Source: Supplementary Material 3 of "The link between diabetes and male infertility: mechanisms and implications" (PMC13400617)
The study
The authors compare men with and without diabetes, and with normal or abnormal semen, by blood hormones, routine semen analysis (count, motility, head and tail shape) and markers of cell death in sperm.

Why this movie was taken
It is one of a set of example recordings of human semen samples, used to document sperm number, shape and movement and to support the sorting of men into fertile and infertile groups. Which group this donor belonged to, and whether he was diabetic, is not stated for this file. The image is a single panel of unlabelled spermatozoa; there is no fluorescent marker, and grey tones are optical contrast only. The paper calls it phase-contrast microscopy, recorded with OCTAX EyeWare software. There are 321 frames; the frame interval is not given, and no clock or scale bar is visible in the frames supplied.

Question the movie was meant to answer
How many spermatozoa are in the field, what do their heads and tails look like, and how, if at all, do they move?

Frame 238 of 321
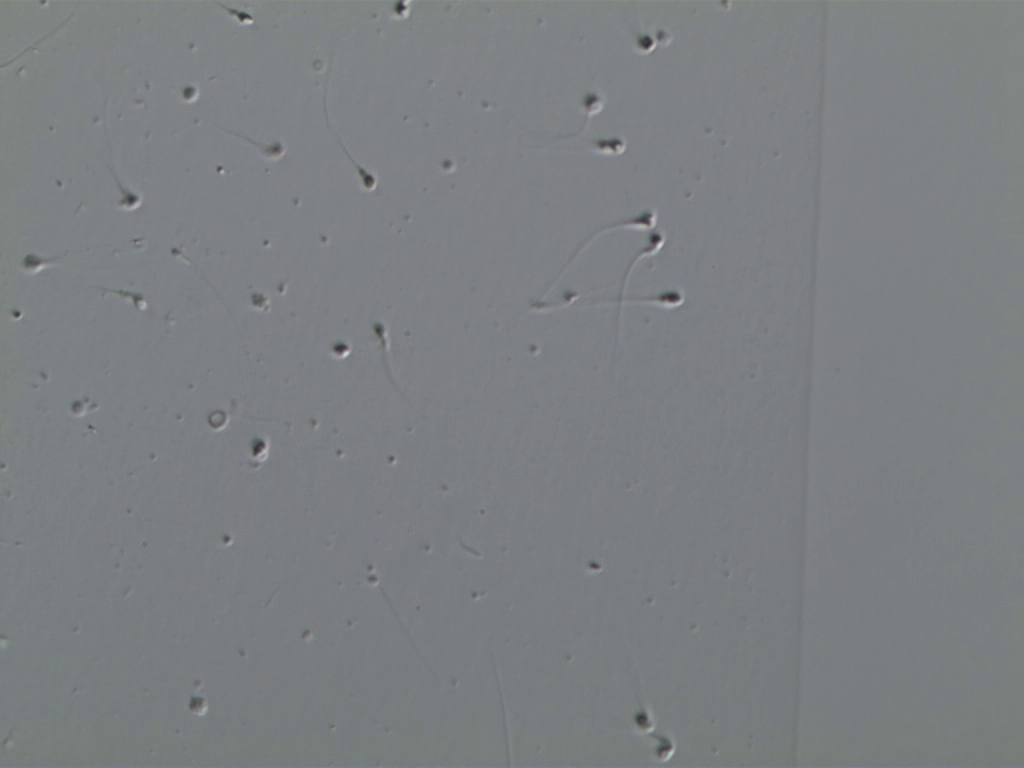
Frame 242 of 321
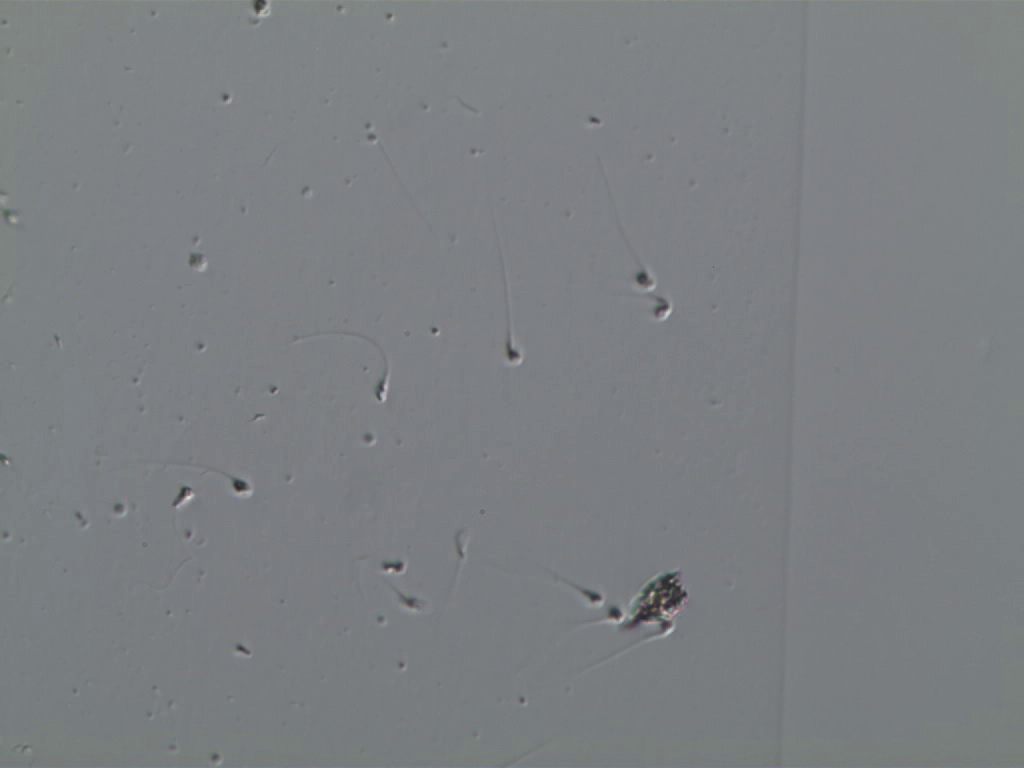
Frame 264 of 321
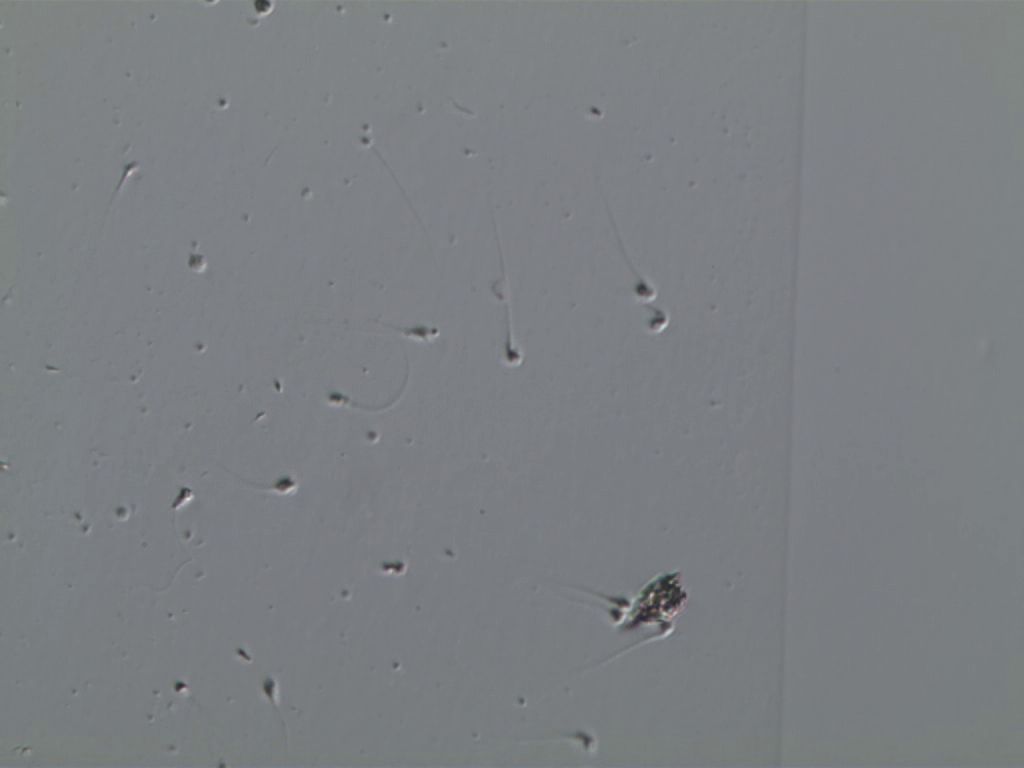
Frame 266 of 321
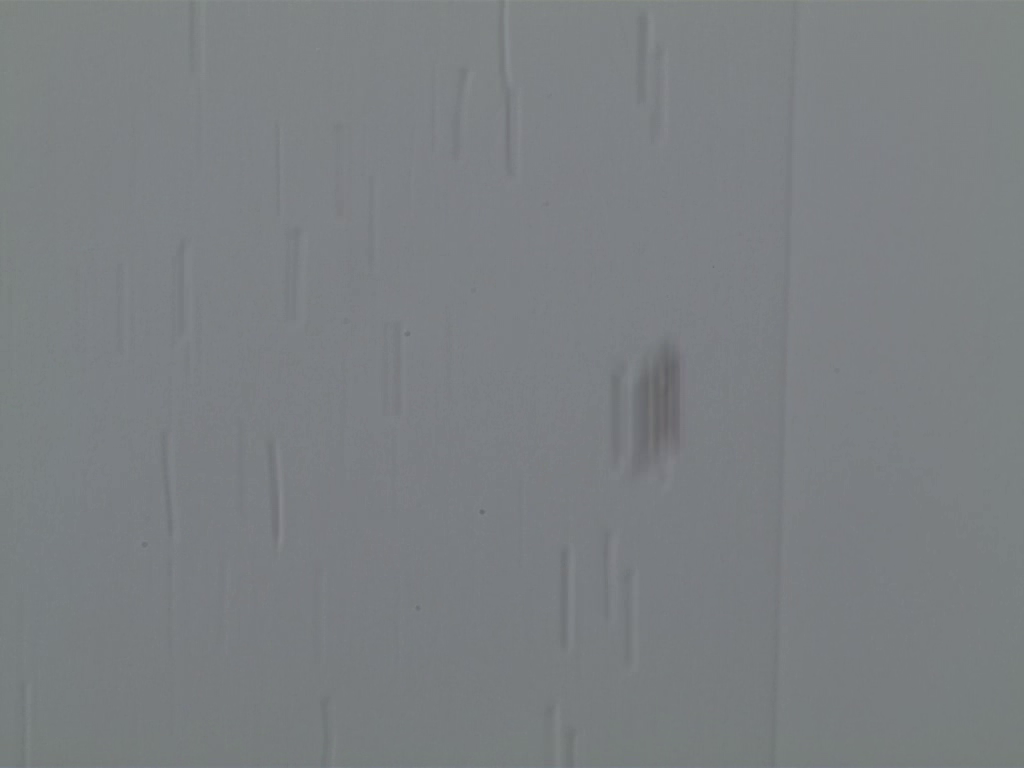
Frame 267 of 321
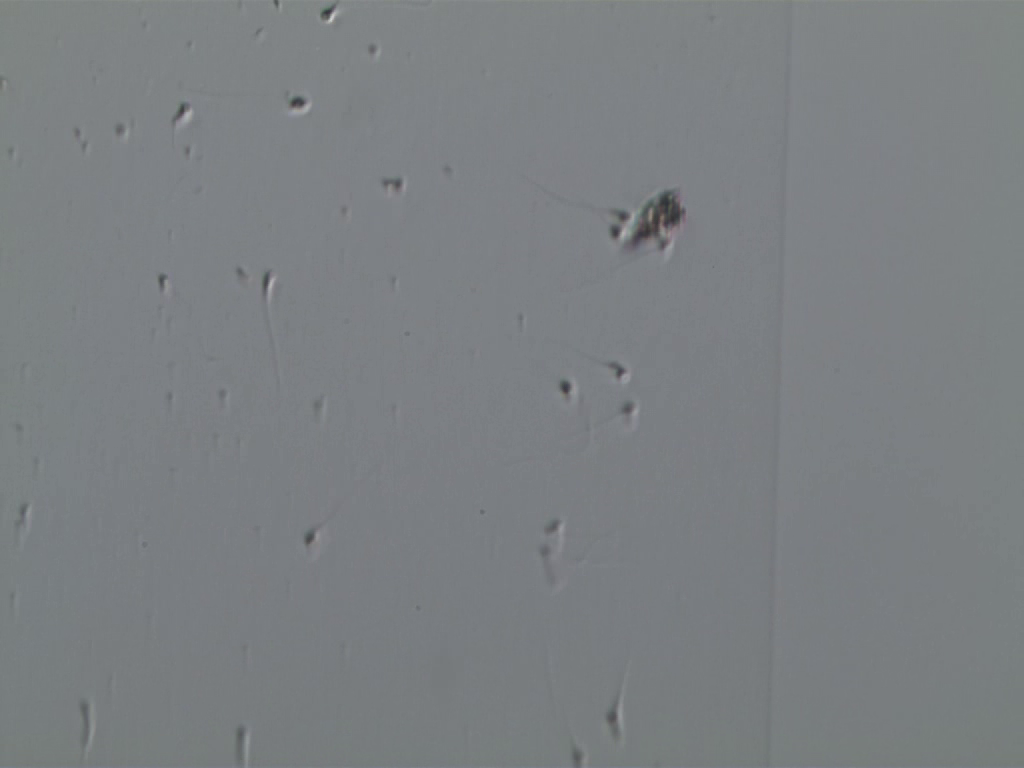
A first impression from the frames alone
A sperm with a still, arched tail unbends, moves and forms an arch again. Seen: the arch is kept through the early part of the stop, the tail is nearly straight by 257, and by 264 the head has moved and turned and the tail is arched again. This rules out a permanently fixed bend. Inference: a flagellum that pauses in one bend and restarts, through calcium or ATP changes, or release from a weak hold. Such cells could be scored immotile in a short recording.

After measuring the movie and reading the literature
A paused sperm with curved tail restarts
One human sperm holds its tail in a slowly tightening curve for about 14 frames and then starts moving and turning, just as another sperm swims past its tail; such stops and restarts are already described in human sperm.

The cause of this pause and restart cannot be tested here: there is no clock, no calcium or ATP signal and no change of surface. What can be tested is whether it happens. It does, in one cell, once.

When the stage stops at frame 242, a human sperm lies with its tail swept into a broad arch. The same cell is visible in every frame to 264, with no splice. Its head moves no more than 2.5 pixels per frame up to 256, then 4 to 21, while a straight-tailed neighbour hardly moves.

The first description needs correcting. The arch is not strictly still: its far part tightens by about 5-8 pixels and the tip slides back over a fixed speck. At 257 the tail is still hooked; it straightens at 259. The curve at 264 is on a turned cell and is better read as a phase of movement. I could not establish that the tail moves before the head: the clear loss of tail shape is at 257, when the head is already moving. A cell at about the matching place after the next stage move keeps moving.

Another sperm enters at 253 and is about 34 pixels from the arch at 256. It is out of focus and no head contact is seen, but a nudge is not excluded. A neighbour also changed its tail shape at 255-256, so a shared disturbance is possible, although the straight cell stayed put. That neighbour switched several times with no swimmer visible nearby, but also once when a sperm was close. Evidence on triggering therefore points both ways. Continued movement afterwards suggests, but does not prove, that the cell's own tail motors restarted.

The other five movies move too much to score, so absence there means nothing.

In the passages I read, the source paper gives motility only as class percentages; its one sperm-image figure shows stills. The nearest known work I opened describes unstimulated human sperm that arrest with a J-shaped tail for up to 20 seconds with brief bursts, and equates this with older "freeze" classes. Loosely held mouse sperm also detach spontaneously.

My conclusion: a real but ordinary stop-and-start in one sperm. That such a cell could be scored immotile in a short clip is reasonable but unmeasured. Only the coincidence with a passing sperm is unusual, and it rests on one event.

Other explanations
1. Restart triggered by the passing sperm (touch or flow): about 0.35 as a trigger, under 0.1 as the whole explanation. FOR: it enters at 253, moves about 20 px/frame, and its head is about 73, 52 and 34 px from the nearest arch point at 254, 255 and 256 (faint ridge, approximate); the restart is at 256-257; a neighbour also reversed its bend when a sperm came close at about 282-284. AGAINST: no head contact seen before the tail moves, and the intruder is out of focus until about 259. A swimmer passing the straight-tailed cell did not move it (1 of 1), but that cell may be dead, so this is a weak control. The first reader named such a push as refuting; it is neither shown nor excluded.
2. Release from a weak hold on the glass: about 0.3, can coexist with the best explanation. FOR: head nearly fixed beforehand. AGAINST: a merely held sperm would usually still beat; the tip slides over the speck, so it is not pinned there. Surface contact was not tested.
3. Shared disturbance of the chamber at 255-256: about 0.05. FOR: two cells change at once. AGAINST: the straight-tailed cell stepped 0.1-0.3 px at 255-257.
4. Beat caught at the same phase each frame: about 0.03; frame interval unknown. AGAINST: about 14 frames of slow change, then sudden loss of the shape.
5. Drift, focus or splice artefact: about 0.02.
6. Two cells confused within 242-264: under 0.02.
7. Calcium or ATP change as cause: cannot tell.

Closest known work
PMC6736438 (opened, passages), the nearest: human sperm followed for 3-3.5 min switch behaviour without stimulus. "Type 4" cells arrest with midpiece and anterior flagellum in a tight J or coil, with bursts of 100-500 ms, virtually immobilised for up to 20 s; under 3% of events. It equates this with Burkman 1984 "freeze and freeze-flex" in about 7% of cells from normal semen. SAME: human sperm, held bend, return to movement. DIFFERS: here a broad mid-tail arch rather than a tight midpiece J, a swimmer passing at restart, no clock. LEFT AS NEW: only the coincidence with the passing sperm, one event.
PMC4354980 (opened, passages): loosely tethered mouse sperm spontaneously detach and swim. SAME: transient hold. DIFFERS: mouse, and the tethered tails keep beating.
PMC5680276 (not opened; abstract): head-tethered human sperm beat and rotate.
Burkman 1984: not opened, known only through PMC6736438.

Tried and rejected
A first claim that the tail leads the head by 1-2 frames was withdrawn: the tail correlation at 256 is not clearly below that at 242. Alignment on one speck failed (22 px jump) and was redone; at 264 the redone alignment also failed (-11.9 px), so aligned values there are not used. Over-brightened frames saturated. The tracker gave 21 candidates in the main movie; apart from the target, only the group at about 677,157 and 688,280 was checked by eye, and it showed slow crawling, joining and focus change, not a clear restart; the rest are unchecked, so no rate is quoted. Blob detection for movies 5-7 did not finish; only still-stretch detection was run there.

